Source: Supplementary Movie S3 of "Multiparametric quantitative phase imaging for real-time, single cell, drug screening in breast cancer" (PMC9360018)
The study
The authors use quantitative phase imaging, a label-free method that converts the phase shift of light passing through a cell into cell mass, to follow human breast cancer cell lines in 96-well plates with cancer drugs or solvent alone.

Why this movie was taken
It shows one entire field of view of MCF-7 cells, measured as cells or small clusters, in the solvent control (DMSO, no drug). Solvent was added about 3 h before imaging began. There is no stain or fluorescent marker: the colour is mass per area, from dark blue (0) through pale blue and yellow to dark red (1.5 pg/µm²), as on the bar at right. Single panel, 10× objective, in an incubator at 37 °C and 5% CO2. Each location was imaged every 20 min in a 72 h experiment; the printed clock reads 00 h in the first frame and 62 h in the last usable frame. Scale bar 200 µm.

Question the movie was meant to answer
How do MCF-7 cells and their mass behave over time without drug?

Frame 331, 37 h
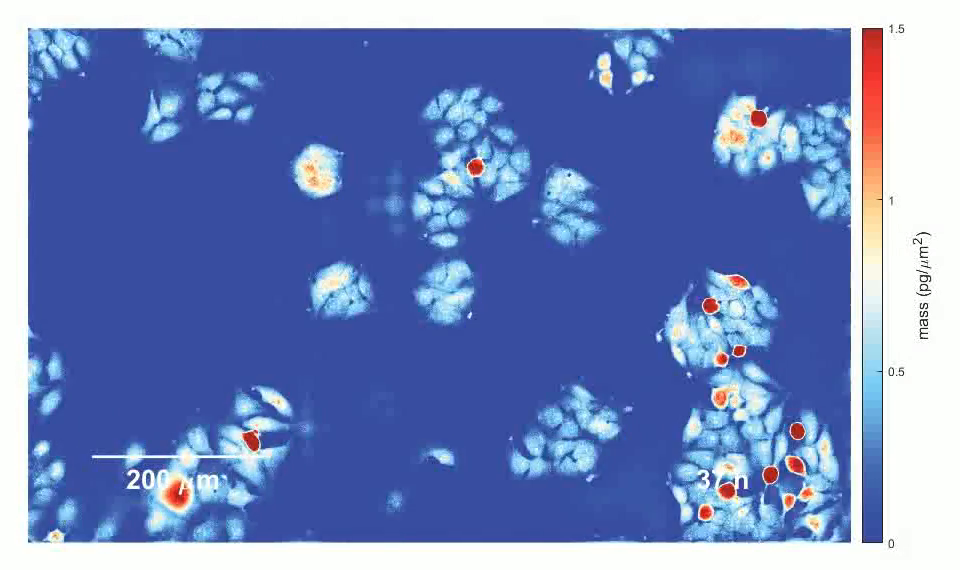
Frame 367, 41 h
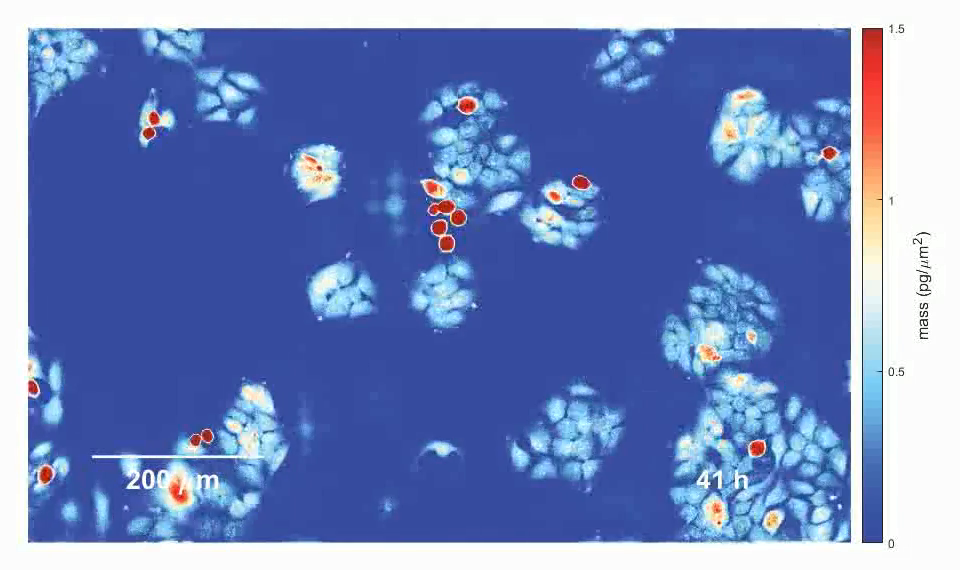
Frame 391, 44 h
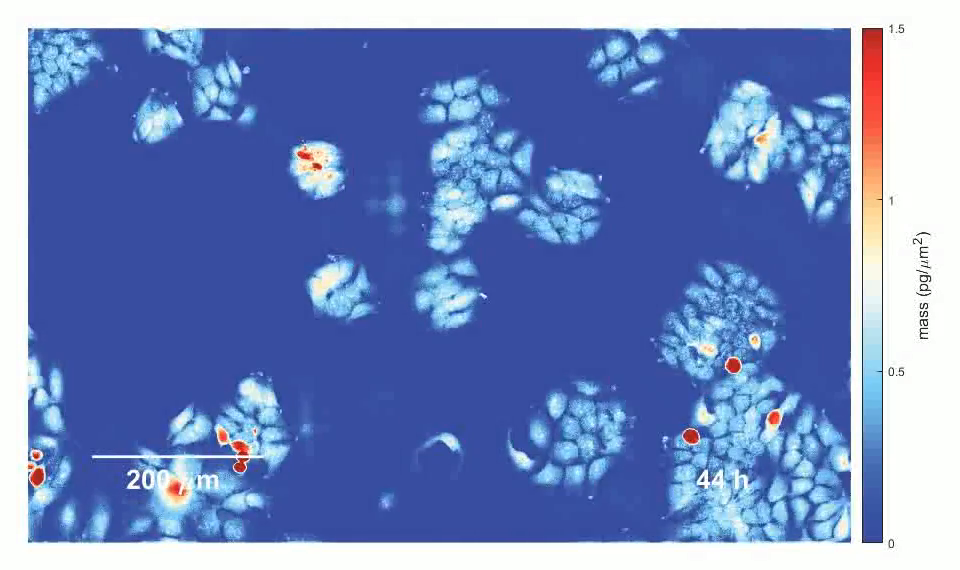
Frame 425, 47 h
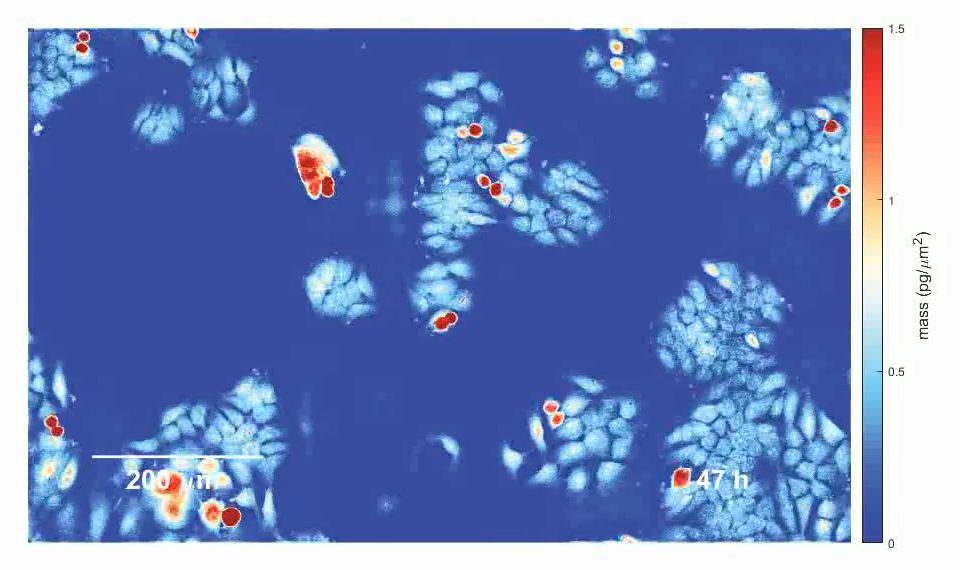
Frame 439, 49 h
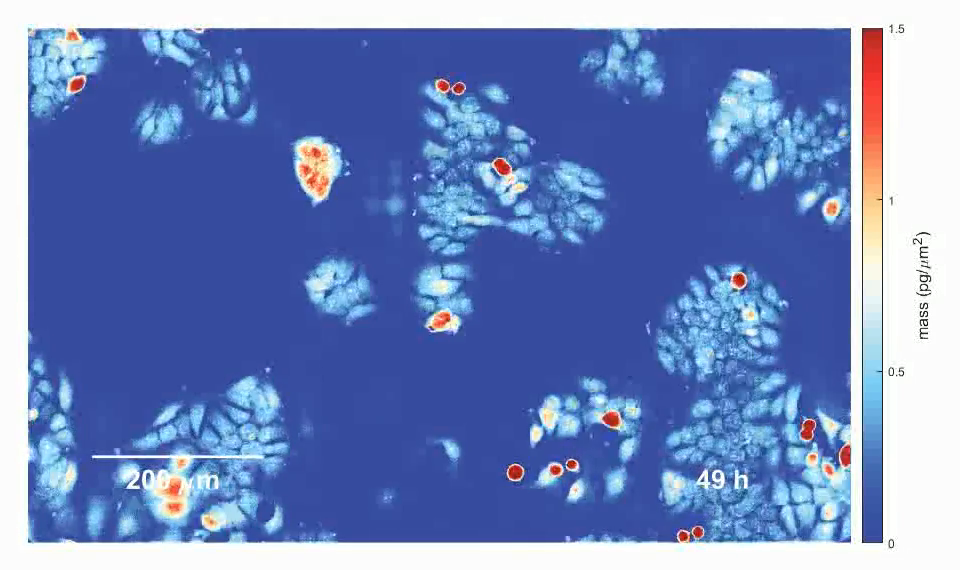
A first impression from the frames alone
A whole small colony pauses for about 28 h, then two cells enter mitosis almost together. Seen: this group divides cell after cell from 20 h, with a last dense body near 32 h. No sampled frame shows a rounded cell until about 60 to 61 h, when two round close in time. A pale-edged internal gap is visible around 52 to 54 h. The similar-sized right-hand group divides at 26 to 32 h and again from about 45 h, by which time it has met the lower tip of the upper-middle island. Known: proliferating cells can enter reversible spontaneous arrest after mitosis. Inference: sisters and cousins may have inherited a shared arrest signal (for example mother-cell stress or p21) and left it together, or a small isolated colony may lack a pro-growth input that contact with a larger island supplies. A colony-level pause with coordinated exit is more unusual than arrest of a single cell.

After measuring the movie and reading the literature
One small cancer-cell colony stops dividing for 28 hours
In an undrugged dish of breast cancer cells, one isolated group of about ten cells showed no visible division for 28 hours while other cell groups of its size in the same view kept dividing, and then two of its cells (not the whole group) divided within 40 minutes of each other just before the film ended.

Untested first: no lineage tracks, no cell-cycle marker and no second MCF-7 control field exist here, so cause and repeatability are open. The 'leaving together' part of the finding came out against: 2 of about 10 cells divide, then the film stops.

The gap itself is real. The movie holds 187 images at 20 min, and I looked at every one for the left-hand central group. Cells split at 20.0, 21.7 and 23.7 h; a dense body lingers at 24-26 h, and a small odd one at 30.3-31.7 h is probably a last division on the mound. After that nothing rounds until 60.0 h. Peak local density stays at or below 1.02 pg/um2, against 1.33-1.5 in the mitoses that follow.

The surrounding cells behave differently. By mass, 6.4 dense events were expected in this group and none occurred. For patches above 600 or 1100 pg, dense-free 28 h windows occur only around this one colony, at three density cut-offs. The similar right-hand group and the isolated upper-left group divide again at 44-54 and 45-49 h.

Two results temper this. First, MCF-7 cells double in 24.6 h by counting and small colonies here divide in rounds with long quiet intervals, so most of the 28 h is normal interphase. The unusual part is that cells born at 20-24 h had mostly not divided by nearly 60 h, inferred without tracking. Second, the recheck found another non-dividing family: a lone cell in the lower middle divides at 4.3 h and neither daughter divides in the next 57.7 h. Small non-dividing families are thus not unique in this field. That pair fits shared arrest of sisters, but it is also isolated, so isolation gains some weight. Isolation alone is not enough, because the upper-left group is isolated and thrives.

Growth did not stop at once: mass rose about 13% from 32 to 44 h, then flattened. The flattening is weak evidence, since other colonies flatten late and the processing includes background removal.

The best reading is a family of slow or temporarily arrested cells. Correlated cycle lengths among relatives and twin arrest are known in other lines. The paper shows broad growth-rate spread in untreated MCF-7 clusters, including values near zero, and growing examples, but no division gap. It remains one colony: a modest, new case of a known kind.

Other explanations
1. Chance within a small semi-synchronous group with a broad cycle-length spread, about 23%. For: UpLeft has quiet gaps of about 17-18 h, TL1 shows none for its first 22.7 h and Left itself none for its first 19.3 h; the group was picked from a field. Against: 0 seen, 6.4 expected; only colony-sized dense-free patch in five windows.
2. Isolation withholds a growth input, about 8% (raised after recheck). For: the isolated lower-middle pair never divides in 57.7 h. Against: UpLeft is isolated throughout and divides at 25-28 and 45-49 h; Right divided repeatedly while isolated, and its 44.3-47 h divisions are at the end away from the island. Isolation is therefore not sufficient; a partial effect is untested.
3. Stress, damage or crowding in the mound, about 6%. For: long dense body at 24-26 h, odd small body at 30.3-31.7 h, flat mass after 44 h. Against: no fragments; the last two divisions look normal.
4. Missed mitoses, about 3%. Against: every image inspected. For: 37 of 342 dense events in the field last one image, so single events can be short.
5. Mass plateau as proof of arrest: rejected as independent evidence, see rejected tests.

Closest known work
Nearest opened: PMC7018508 (passages), cycle-length correlations out to second cousins in lineage-tracked neuroblastoma cells. Same: family-wide slow or fast cycles. Different: other cell line, no colony-wide gap described in the passages read.
PMC6299096 (passages): colon cancer, sister correlation 0.73, cousins 0.34; shared fate not from proximity.
PMC5364389 (passages): RPE1, both daughters arrest in 16% (10/64) of mitoses, linked to inherited p21; pairs, not colonies.
PMC13624361 (passages): untreated MDA-MB-468, 72 h, 39 of 4,000 initial cells survive undivided; prolonged intermitotic times in some pedigrees.
PMC13473582 (passages): bone marrow stromal colonies with inter-colony differences and division synchrony beyond a non-interacting model.
PMC8703172: abstract only, spontaneous G0 in prostate cancer cells.
Left as new: one MCF-7 example in which a whole group of about ten lacks mitoses for 28 h beside dividing groups.

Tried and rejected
Repeated or spliced frames: exactly 3 copies per image, no effect on timing. Background drift: empty-region baseline only 0.048 to about 0.04.
Density cut-off and mass floor: result unchanged at 1.2, 1.3 and 1.4 for floors of 600 and 1100 pg; weaker at 300 pg, where a few other sparse patches also lack events.
Mass plateau: not used as proof. TL1+TL2 also falls from 2182 to 1873 pg at 44-55 h while cells remain, and UpLeft stalls after 47 h; the Methods subtract an 8th-order polynomial and use a 100 px rolling ball, which may affect large colonies (inference).
My earlier flat rejection of isolation: softened, because the lower-middle isolated pair never divides.
Not done: automatic cell counts, lineage tracking through the mound. Discarded: Right after 44 h and MidBottom box masses (neighbours enter, cells leave). TL1 interval between divisions is ambiguous, since the undivided partner may be the cell that divides later.

